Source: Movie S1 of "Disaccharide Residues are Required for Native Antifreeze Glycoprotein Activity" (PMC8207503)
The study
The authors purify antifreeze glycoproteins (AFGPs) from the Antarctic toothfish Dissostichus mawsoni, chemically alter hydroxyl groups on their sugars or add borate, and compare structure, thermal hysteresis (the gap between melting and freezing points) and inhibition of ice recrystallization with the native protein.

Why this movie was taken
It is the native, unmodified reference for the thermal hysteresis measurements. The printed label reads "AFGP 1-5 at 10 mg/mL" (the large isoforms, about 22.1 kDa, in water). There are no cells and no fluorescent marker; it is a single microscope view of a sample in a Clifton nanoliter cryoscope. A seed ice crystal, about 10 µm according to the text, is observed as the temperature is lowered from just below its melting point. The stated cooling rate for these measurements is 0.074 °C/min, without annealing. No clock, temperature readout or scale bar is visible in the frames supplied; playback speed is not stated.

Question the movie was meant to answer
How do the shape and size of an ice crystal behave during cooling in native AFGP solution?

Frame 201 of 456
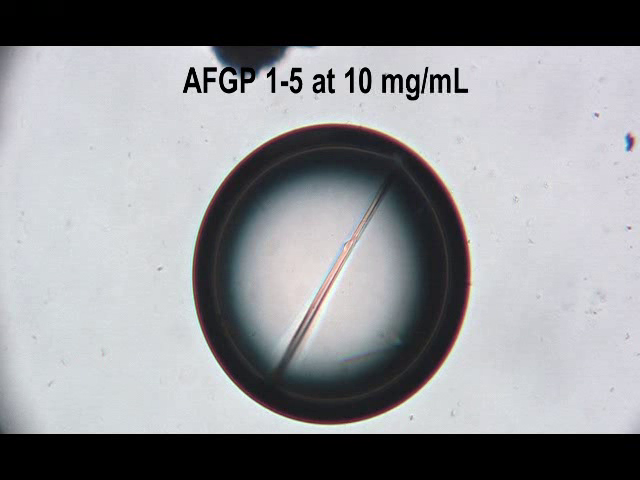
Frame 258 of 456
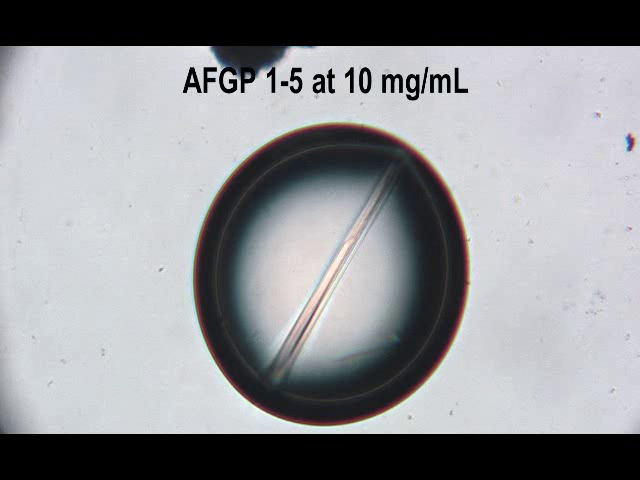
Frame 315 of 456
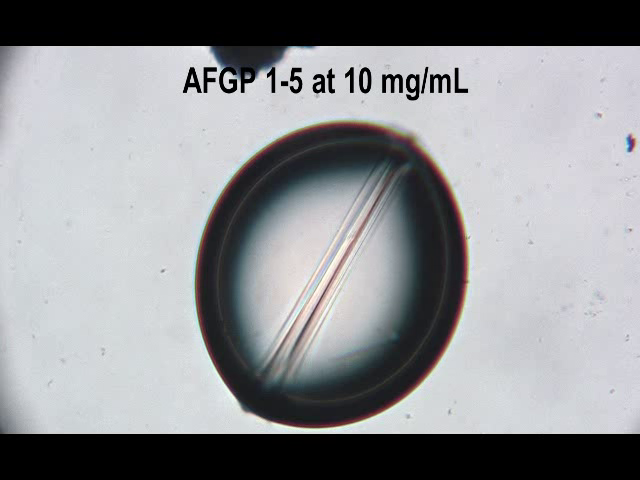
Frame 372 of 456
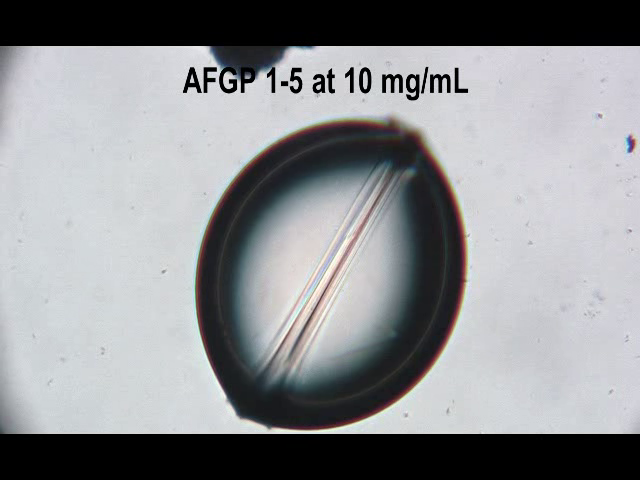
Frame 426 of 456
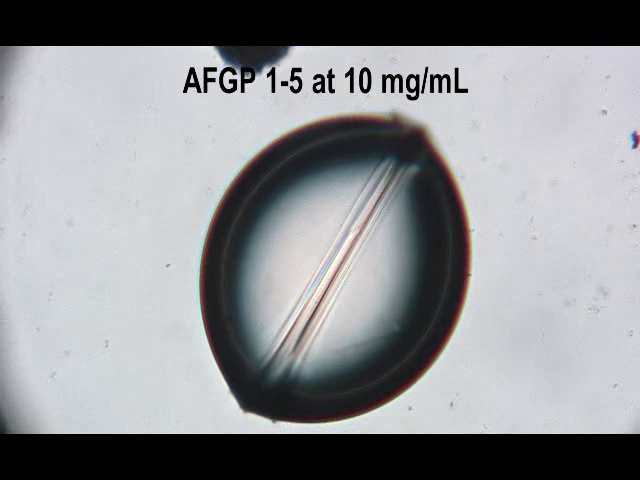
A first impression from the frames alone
Flanks escape, widen and stop again while the ends keep growing. Frames: visible width is steady until about frame 201, increases, accelerates from about frame 268 and stops near frame 305, while the droplet is stretched until about frame 385. Established: an adsorbed surface can stay pinned up to a critical supercooling. Simple steady cooling past that point would be expected to keep the flanks growing. Inference: the flanks may be re-covered by AFGP, perhaps concentrated by rejection from growing ice, or locally warmed by latent heat. A temperature hold alone does not readily explain why only the sides stopped.

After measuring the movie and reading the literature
Ice shaft's sides stop while its ends lengthen
In one movie of antifreeze glycoprotein solution an ice shaft thickens and then its two sides stop one after the other, while its ends keep pushing outward for a further 60 to 80 frames.

What cannot be tested comes first: there is no temperature record and no labelled protein, so why the sides stop remains open.

What is seen is clear, in one native-protein crystal. A fine ice shaft crosses the droplet, stays nearly constant in width, thickens from about frame 220-240, and then its sides stop. Measured from the core line at six positions, the right side halts at frames 288-293 and the left at 309-315, and neither moves more than about 0.3 pixel afterwards. The droplet meanwhile is still drawn out along the shaft: from 315.9 to 333.1 pixels, almost equally at both ends, until frame 371-376. Crusts grow at the end and marks on the shaft stay still, so ice is being added at the ends. The refraction pattern nearly freezes, though slight depth growth until about frame 340 is possible. The first reader's observation therefore holds for 2 of 2 flanks, with two stops instead of one.

Of four other movies, one repeats it clearly. In AFGP 8 the right flank pauses over frames 1627-1807 while the left still moves and the ends lengthen; the right then restarts while the left waits until about 1897. The legend says this growth took place without further cooling. Caveats are a single measuring position and debris beside the right flank. AFGP-car is only suggestive, because focus shifts. AFGP-ald, closest to native, counts against a general rule: its bundle keeps widening. AFGP-ipp could not be scored.

The preferred inference is that faces able to bind the protein escape and are held again separately, while poorly protected ends use up the remaining driving force. Against it, end growth slows from 0.40 to 0.12 pixel per frame after the flanks stop, and in AFGP 8 the last flank and the ends settle nearly together. Both fit a falling supercooling, with flanks needing more of it than ends; that rival is not excluded, and AFGP 8 was evidently warmed by hand later. Out-of-step pausing and restarting is the one result that a uniform temperature change does not produce alone.

The paper reports thickening after spicules reach the interface, not the arrest; Figure 4 shows only hysteresis bars, and Figure S12 was not viewed. Preferential c-axis bursting with local AFGP escape is known (PMC3481565), as are models of faces halting and restarting (PMC5338005). What is left as new is the staggered timing of flank arrest: a modest, measured case of a known kind.

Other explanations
1. Supercooling falls (hold, slight warming, or concentration of the remaining liquid) and flanks need more supercooling than ends, with the two flanks differing in threshold: about 30%. For: end growth decelerates from 0.40 to 0.12 px/frame and everything is still by 376; S5 was later warmed until it melted, so temperature was set by hand. Against: needs unequal thresholds for two flanks, and does not by itself give the S5 restart. It is not excluded for S1.
2. End extension is passive droplet relaxation: about 8%. For: decay to a plateau. Against: symmetric gain, growing crust, stationary shaft marks.
3. Flanks continue thickening in depth: about 5%. For: small pattern change to about frame 340. Against: near-frozen pattern after 346.
4. Tracking, focus or drift artefact: about 2%. Against: line-to-line distances at six stations agree, and the same tracker follows earlier motion.
5. Widening by added parallel spicules rather than moving faces: compatible with the above; lines move smoothly outward, but inner lines halt near 250-260.

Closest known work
Nearest: PMC3481565 (opened, passages): moderate AFPs including AFGP burst along c because prism/pyramidal planes are better protected than basal planes, with occasional local growth near the freezing point, more pronounced in AFGP. Same: anisotropy and local escape. Left as new: only the timed, staggered arrest of flanks after burst, with ends still growing.
PMC8207503 (source, passages and movie legends): thickening after reaching the interface is stated; arrest of the sides is not.
PMC5338005 (opened, passages): AFGP makes basal-face growth oscillate in microgravity; reviews models where a face halts at a critical interfacial impurity level and restarts. Same mechanism class; differs in face, setting and periodicity.
PMC4233703 (opened, passages): AFPIII accumulates on prism but not basal planes, time constant 6-90 s; different protein, no post-burst flank.
PMC7175324 (opened, passages): burst from bipyramid tips; nothing on flanks in the passages read.
The older Knight and DeVries papers were not available to open, so print priority is not settled.

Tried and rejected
Envelope width by gradient threshold: too noisy, replaced by line tracking from the core line. Raw pattern correlation: confounded by drift, replaced by registered RMS. End speed-up at frame 300: possible threshold jump, rejected. AFGP-ald quantification: end readings clipped by the frame, used only qualitatively. AFGP-car line positions jump with focus, so it was dropped from the count of clear repeats. S3-S5 were decoded at every 3rd, 8th and 6th frame. A check failed (missing module). Frame rate and temperature could not be recovered.

